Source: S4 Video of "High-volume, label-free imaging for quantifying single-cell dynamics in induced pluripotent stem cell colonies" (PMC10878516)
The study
The authors develop neural networks that find nuclei and mitoses in phase contrast images of human induced pluripotent stem cell (iPSC) colonies, so that single cells and their progeny can be tracked without a fluorescent label.

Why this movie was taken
It is a longer recording than the main datasets, made from cells seeded more sparsely so that they could be followed for about 36 h. The two frames checked are greyscale Zernike phase contrast (10x/0.3 objective), with no colour overlay or fluorescence. The view is one panel stitched from overlapping tiles; the black strips at the borders are outside the tiles. The line is not named for this movie; it is probably the WTC-11-derived iPSC line carrying mEGFP-tagged histone H2B. No drug treatment is mentioned. Images were typically taken every 2 min, but the file has only about 361 distinct frames, so roughly 6 min apart here. The printed clock (apparently h:min) runs from 00:00 to 35:58. Scale bar 250 µm.

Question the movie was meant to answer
How do cell number and the rate of cell division in the colonies behave over a long period in culture?

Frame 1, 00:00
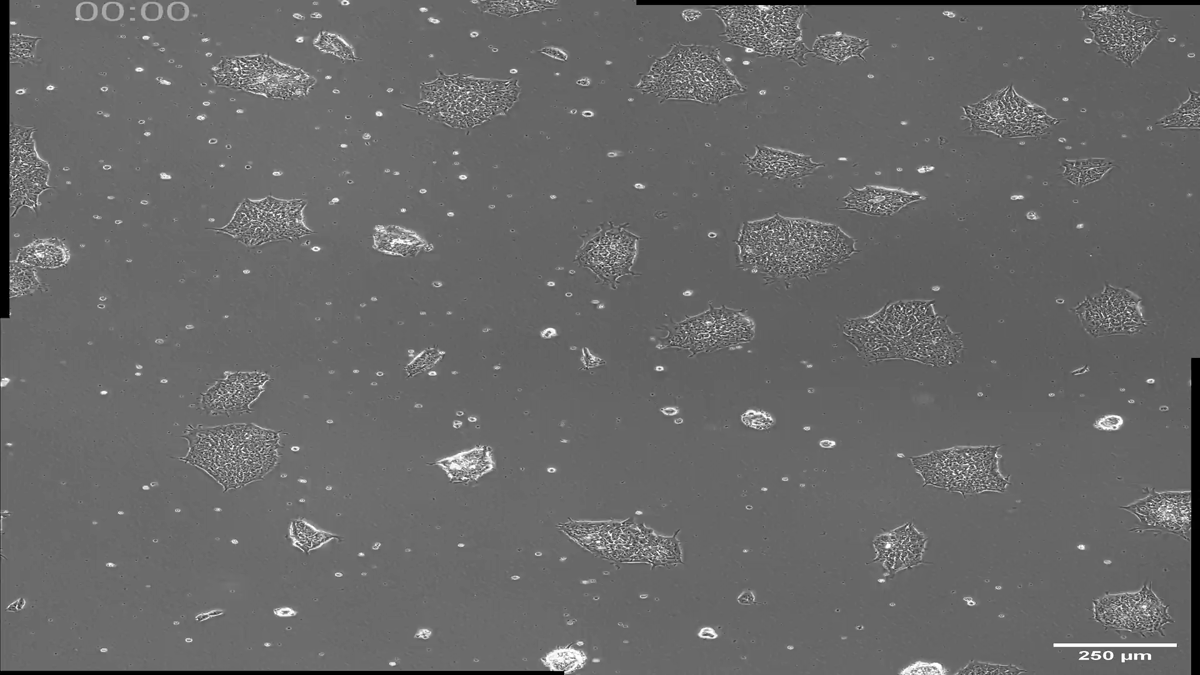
Human induced pluripotent stem cells grow as epithelium-like colonies: E-cadherin junctions bind neighbours together, while integrins anchor them to the coated dish. In other work, these cells have a short G1 and divide roughly once a day, and cells isolated from neighbours often die. Each dividing cell rounds up, condenses its chromosomes and splits, changes that phase contrast can reveal without a label. The recording asks whether cell number and division rate hold steady over 36 h, or shift as colonies grow and crowd.

At the start, the culture consists of separate islands with ample free substrate between them, the largest about 250 µm across. Most colonies have already attached and spread into thin, textured sheets. Their margins bow inward between pointed, anchored corners, and some carry fine protrusions, which suggests contractile actomyosin pulling against discrete adhesions. A few smaller clusters are still compact and strongly refractile, so they are thicker and probably less spread, or else contain dying cells piled on top. The many small round bodies between colonies are probably unattached or dead cells and fragments left from seeding. One frame cannot give a division rate, and individual mitoses are not securely resolved at this scale.

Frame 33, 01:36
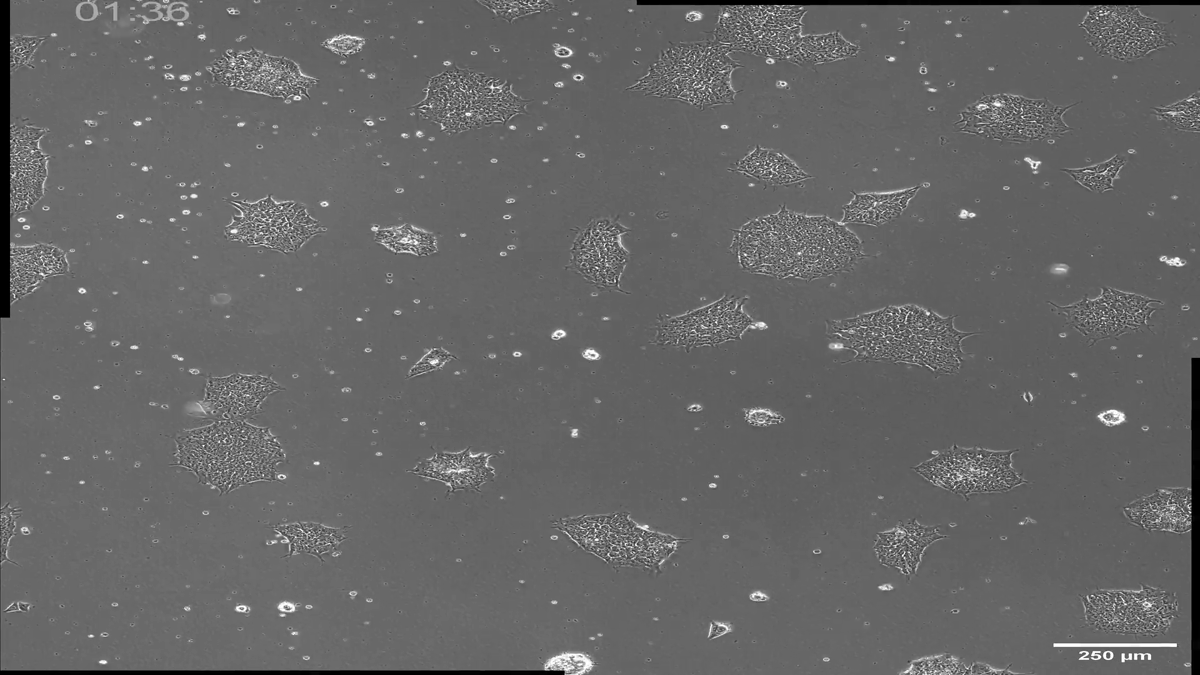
The colonies are still settling onto the substrate, mostly by spreading and reshaping. At roughly one division a day, 1.6 h would add only about 5% more cells, too little to account for these changes. Several compact, refractile clusters flatten into textured sheets with protruding edges, which favours the incomplete-spreading explanation over dying cells for those clusters. Actin-driven protrusion and new integrin adhesions probably pull them out. A few others stay rounded and bright.

Established colonies keep remodelling their margins: some inward-bowed edges fill out, as in the large central colony, while a small one near the right side draws into a thin, spiky form, so protrusion and contraction coexist. Neighbouring colonies also meet: the pair at the top, the stacked pair at lower left, and the large central colony with its smaller neighbour. E-cadherin junctions may follow, but contact alone does not show fusion.

The round bodies between colonies keep changing position and number, supporting loose, drifting material rather than attached cells.

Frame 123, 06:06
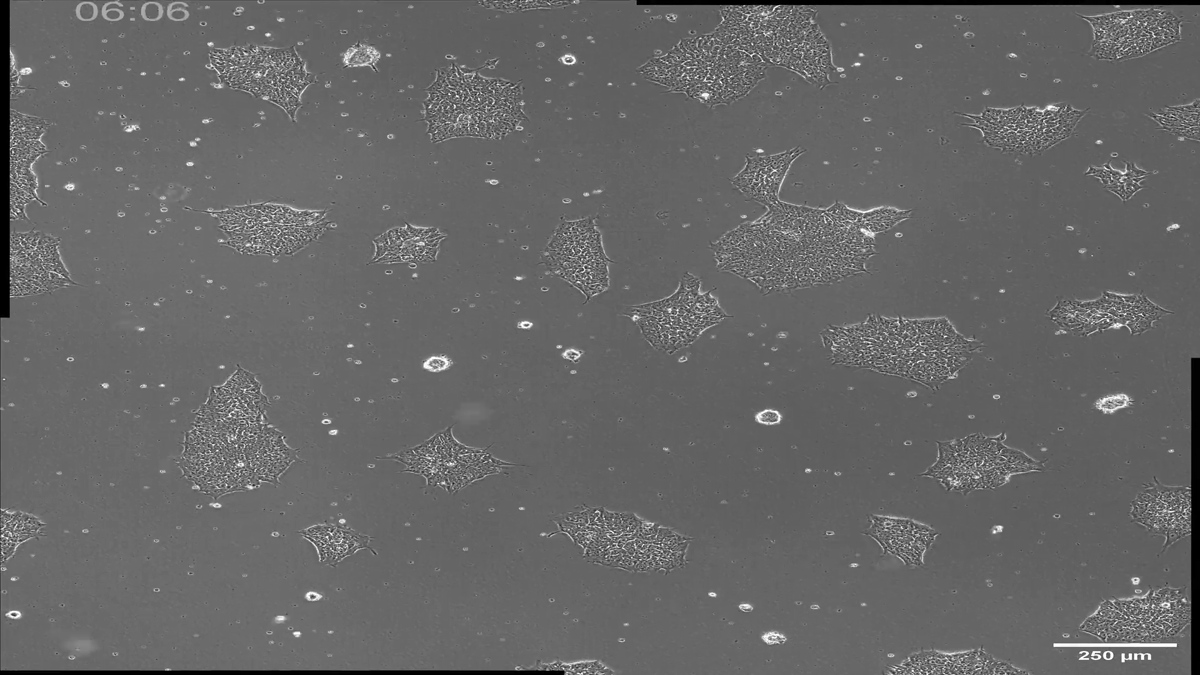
Neighbouring colonies are joining into continuous sheets, so colonies grow by coalescence as well as division. The lower-left pair becomes one teardrop-shaped sheet, the top group closes up, and the large central colony absorbs its right-hand neighbour over the first two hours or so. By about 04:36, thin bridges link the central colony to the colonies above and below. The upper bridge thickens into a concave-sided neck, while the lower one gives way by 06:06. Probably protrusions make first contact, then E-cadherin junctions must strengthen enough to withstand actomyosin tension. At one division a day, 4.5 h would add only about 14% more cells, so a larger colony is no direct measure of proliferation.

Some small clusters instead retract: one left of centre and another below centre round into compact, refractile bodies. This tempers the earlier view that compact clusters are simply awaiting spreading; some are losing adhesion, perhaps because they have too few cells, though death is not shown.

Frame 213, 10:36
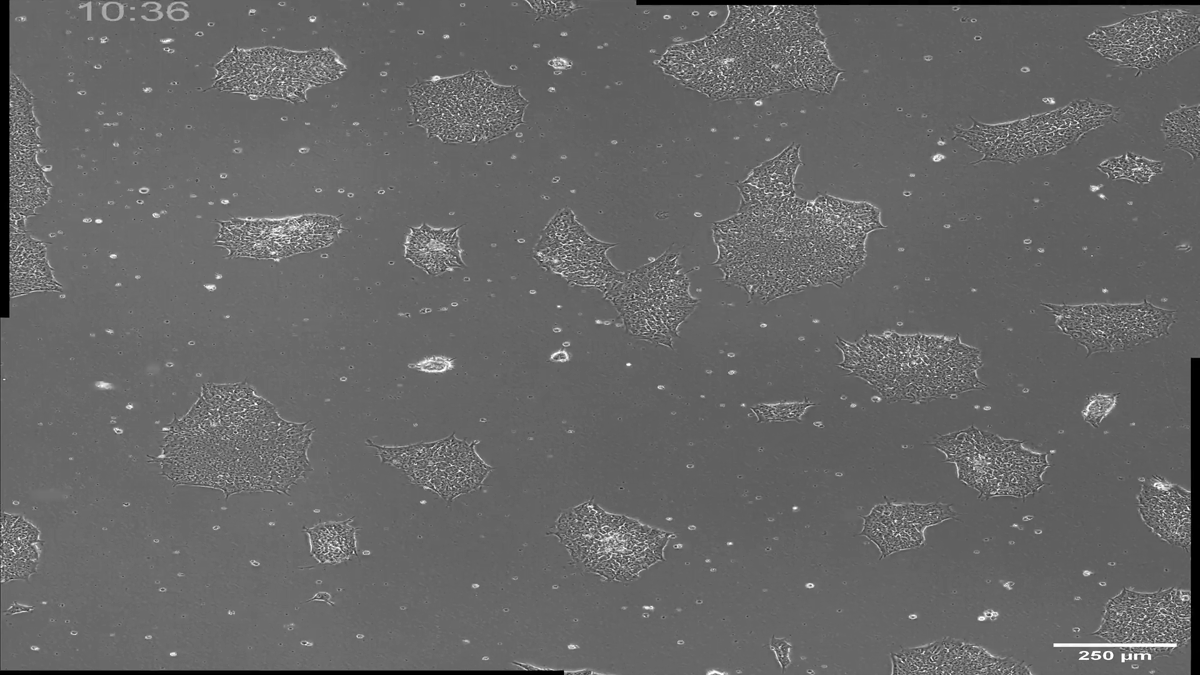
The colonies keep merging, and the merged sheets now relax toward rounder shapes, as expected if junctional adhesion and contractile margins give tissue-like surface tension. The upper-left colony takes in a compact refractile cluster, from contact near 07:36 to one outline by about 09:46. The two colonies left of the large central one meet at about the same time and are still joined by a waist at 10:36. The lower-left teardrop loses its pointed tip and broadens, while the central colony withdraws its right arm and its upper neck widens.

The compact cluster below centre flattens around 08:24 and is a small spread colony by 10:36. This corrects my last note: its rounding was reversible, not committed detachment, so its cells were probably contracted but viable. The one left of centre stays refractile.

Some colonies, notably one below centre, brighten in the middle, probably where cells crowd and thicken. Proliferation may contribute, but contraction could do the same, and divisions remain unresolved.

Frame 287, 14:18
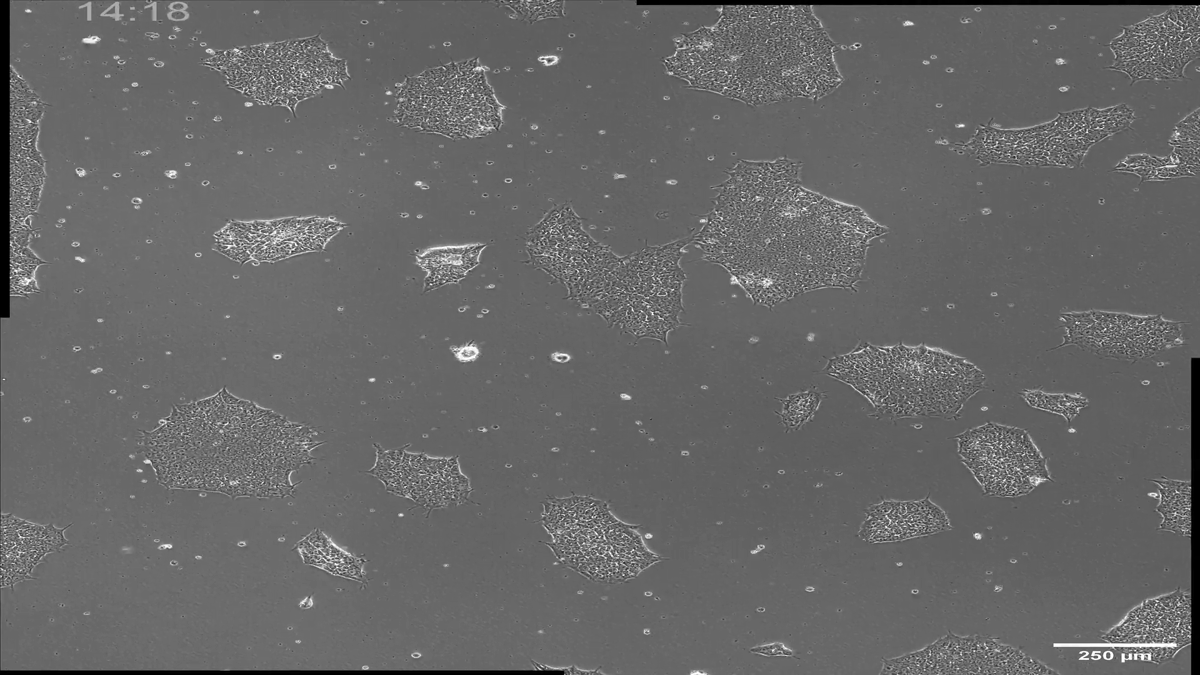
Coalescence continues while individual colonies contract and relax. The paired colonies left of the large central one lose their waist by about 12:22, forming one sheet bent like a V. That sheet then extends an arm that meets the central colony by 14:18, although the contact is narrow and could still fail, as an earlier bridge did. The central colony's upper arm shortens and broadens into its main body, consistent with tension smoothing a merged sheet. At the far right, a small colony has met its larger neighbour.

Small groups diverge. The refractile cluster right of centre flattens around 12:00, whereas the one left of centre rounds further and shifts gradually, so it is probably contracted but weakly attached. Above it, a small colony draws in, leaving a bright, probably thickened upper edge.

The bright middle of the colony below centre has evened out. That favours reversible contraction over accumulating cells in my last note. Cell-covered area rises only about 7% over these 3.7 h, short of the roughly 11% expected at one division a day. The early spreading is largely over, and the colonies now expand slowly; whether their cells are packing more tightly or dividing less cannot be told, because divisions remain unresolved.

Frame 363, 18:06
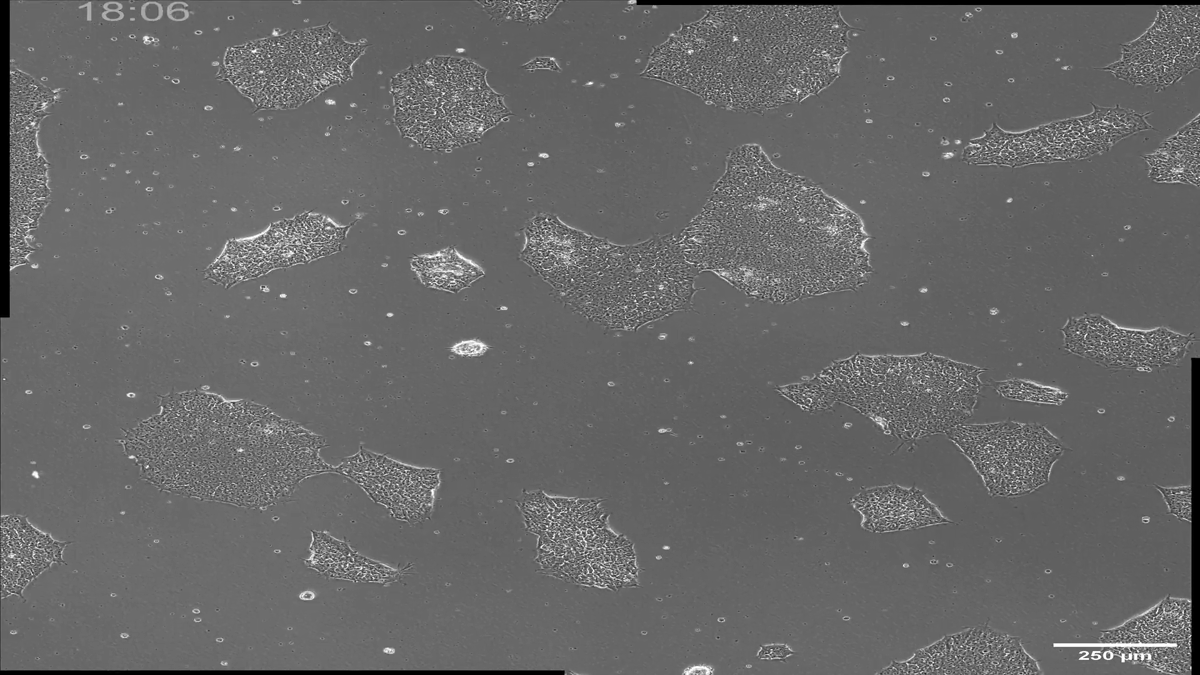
Colonies keep coalescing, and the new junctions are strengthening at different rates. The V-shaped sheet's contact with the central colony thins from about 14:40 to fine threads near 15:30, touches again by about 15:48, then widens into a broad neck, so tentative contact became a load-bearing junction, probably as E-cadherin and actin were recruited.

The large lower-left colony and its right-hand neighbour reach toward each other and are bridged by about 16:30. The neighbour's centre moves about 30 µm closer in the two hours before the bridge forms, while the larger colony's centre stays put and only its edge advances. The approach is therefore mostly the neighbour's own migration; after bridging, pulling may add to it. At lower right, the small group that spread earlier from a refractile cluster below centre joins its larger neighbour by 17:24, and the colony below touches that neighbour by 18:06.

A tiny refractile body right of the persistent one vanishes between 16:46 and 17:24, probably through detachment, whereas a refractile cluster near the top flattens. Bright patches appear within the central sheet, but crowding, piled debris and mitosis cannot be separated. Cell-covered area rises about 12%, faster than before and matching one division a day, though area alone cannot prove division.

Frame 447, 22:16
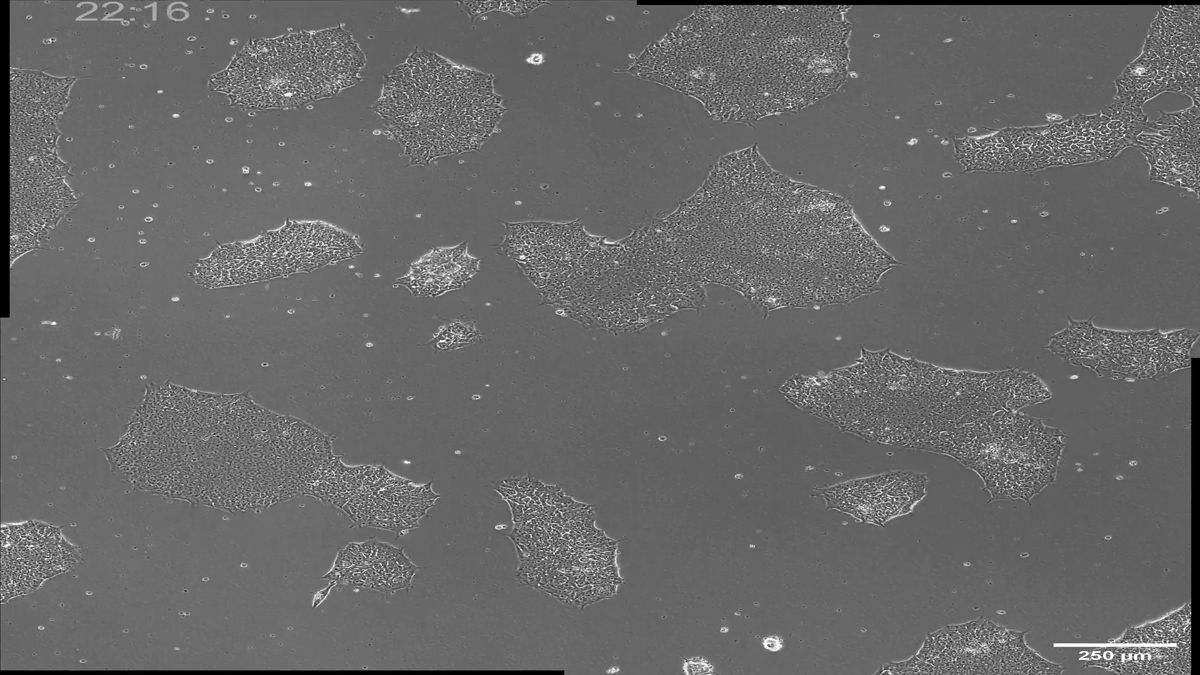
Coalescence now builds broader sheets, with successful contacts maturing over hours. The lower-left bridge widens steadily from 18:06 and is a broad neck by about 20:54, so this junction is bearing tension, probably through E-cadherin and actin reinforcement. At lower right, the elongated group and the colony below become part of one notched sheet by about 20:12. At upper right, the long colony and its edge neighbours have joined by 22:16, enclosing a cell-free gap that is already shrinking.

The persistent refractile cluster left of centre flattens from about 18:48 and is spread, with protrusions, by 20:12. My earlier view that it was losing adhesion was too pessimistic: it contained viable, contracted cells. Conversely, small spread groups at the top and bottom round into refractile bodies, so small size seems to favour instability, not one fate. A tiny body at lower left spreads and contacts the colony beside it.

Total covered area rises about 20% over these 4.2 h, more than the 13% expected at one division a day. Merging only redistributes area among colonies, so it does not explain this gain; division, further spreading or cells entering at the borders must contribute.

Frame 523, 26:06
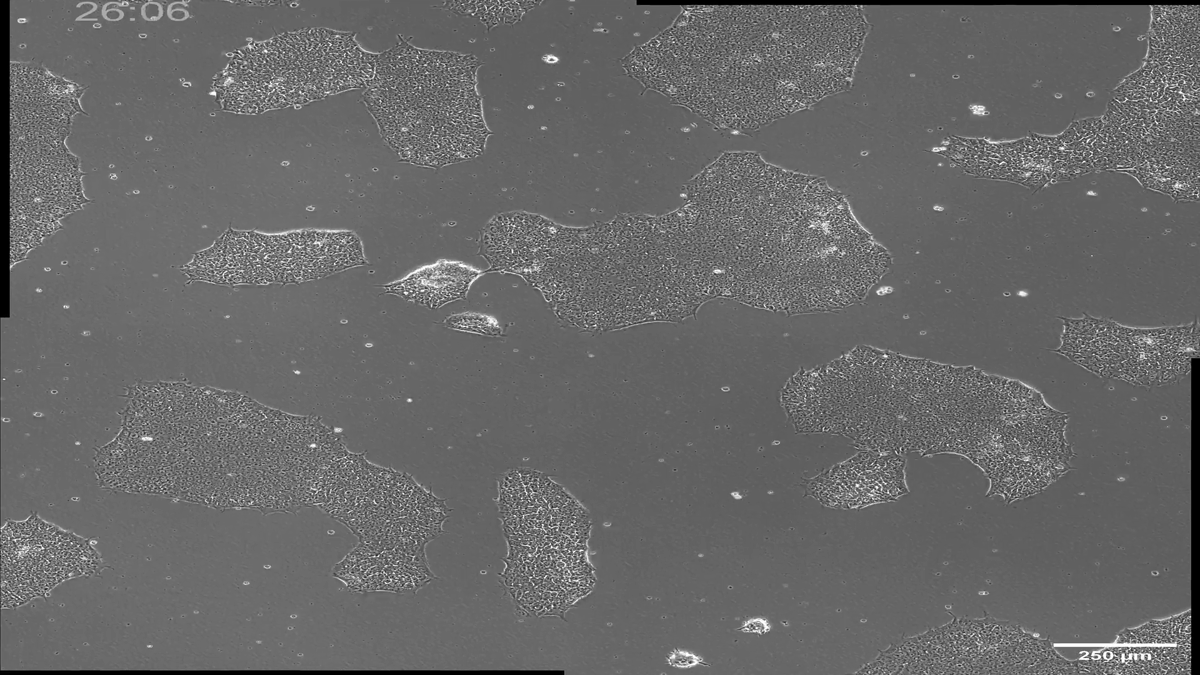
The merged colonies are now closing the gaps and notches left by coalescence while making new junctions. At upper right, the enclosed gap shrinks from about 3,200 µm² at 22:16 and is sealed by about 24:12; at lower right, the sheet's notch fills by about 24:46. Crawling edge cells could do this, as could a contractile actin cable along the margin; these frames cannot separate them.

Small colonies keep joining large sheets. The one below the lower-left sheet first takes in the tiny spread group that had reached its tip, then touches the sheet at a single point by 23:36. That contact is broad by 24:46, and by 26:06 the colony is an arm of the sheet. The two upper-left colonies also touch by 23:36 and hold a neck. The colony under the lower-right sheet makes contact near 24:12, and that junction widens.

The formerly refractile colony left of the central one now reaches it by a thin bridge. Its bright, arched edge suggests thickening under tension, so this link may yet fail. Its smaller neighbour contracts instead.

Cell-covered area rises about 15%, slightly more than one division a day would add, but individual divisions remain unresolved.

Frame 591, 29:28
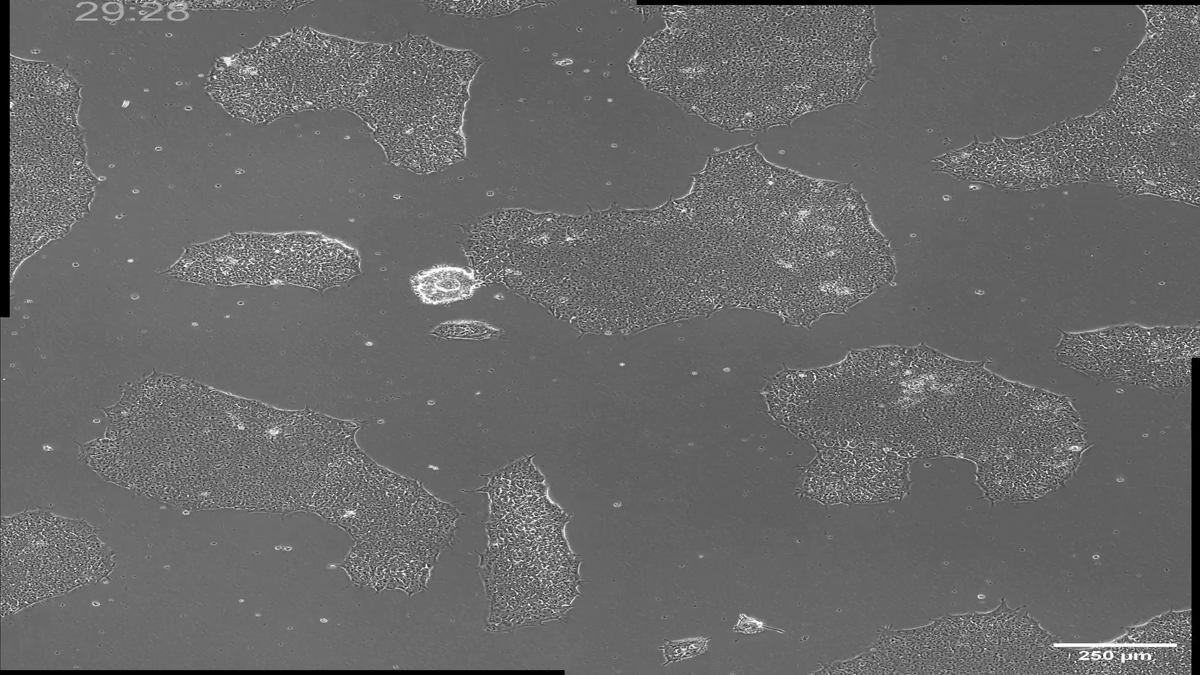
The attached cluster left of the central colony contracts without losing its connection. Its far tip retracts and the cluster rounds into a thick, refractile body by about 28:22, while the thin bridge holds to 29:28. I had warned that this link might fail; so far it bears the tension. Actomyosin contraction probably releases the weaker substrate adhesions at the free end first. The central sheet advances beside the bridge and fills the arch beneath it, so its edge cells also help close the gap.

Elsewhere, the upper-left pair's neck broadens into one continuous sheet, and the lower-right junction widens. Of the two refractile groups at the bottom, one flattens between anchored corners, again showing reversible rounding; the other stays refractile but puts out a long protrusion. The free-standing colony beside the lower-left sheet tapers at its upper end, and their gap narrows from about 86 to 33 µm, without contact.

A bright, granular patch in the lower-right sheet persists from about 27:12, too long and too wide for one mitosis; cells piled on the sheet are likelier. In the same study's light-dose movie, similar patches fade in an unexposed colony but spread at the higher doses, so some of the piled cells may be stressed or dying. Covered area rises about 11%, close to one division a day, but the division rate remains unresolved.

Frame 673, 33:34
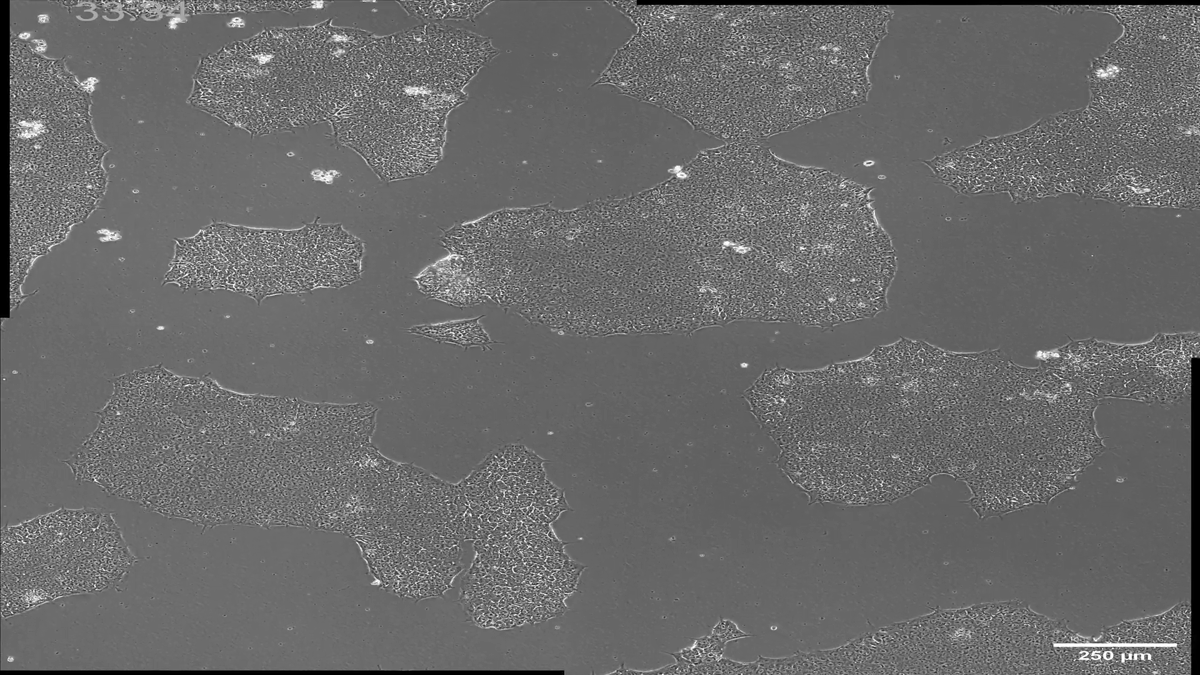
The central sheet now incorporates its contracted, refractile cluster. The bridge widens from about 30:10, the cluster is broadly joined by 31:34, and by 33:34 it is a flatter, tapered tip of the sheet. So the link I doubted matured into a broad junction, and the cluster's thickening was reversible. Shared E-cadherin junctions and renewed substrate adhesion probably let its cells spread again.

Other gaps close too. Fine protrusions span the gap between the lower-left sheet and the free-standing colony at 31:34, their edges touch by 31:48, and the contact zips into a long seam above a narrow cleft by 33:34. The central sheet joins the colony above through a neck, and the lower-right sheet joins its edge neighbour while its notch shrinks. The two small bottom groups spread, and around 31:52-32:10 they touch each other and the sheet below almost together.

Clumps of round, bright bodies appear in single images, at 31:34, 32:04 and 33:34, and are gone or moved about 6 min later. They are therefore loose dead cells or debris drifting past, and those over colonies could be mistaken for mitoses. The lower-right bright patch has largely dispersed. Covered area rises about 23%, well above the 13% expected at one division a day. Colony expansion is speeding up, but the division rate remains unresolved.

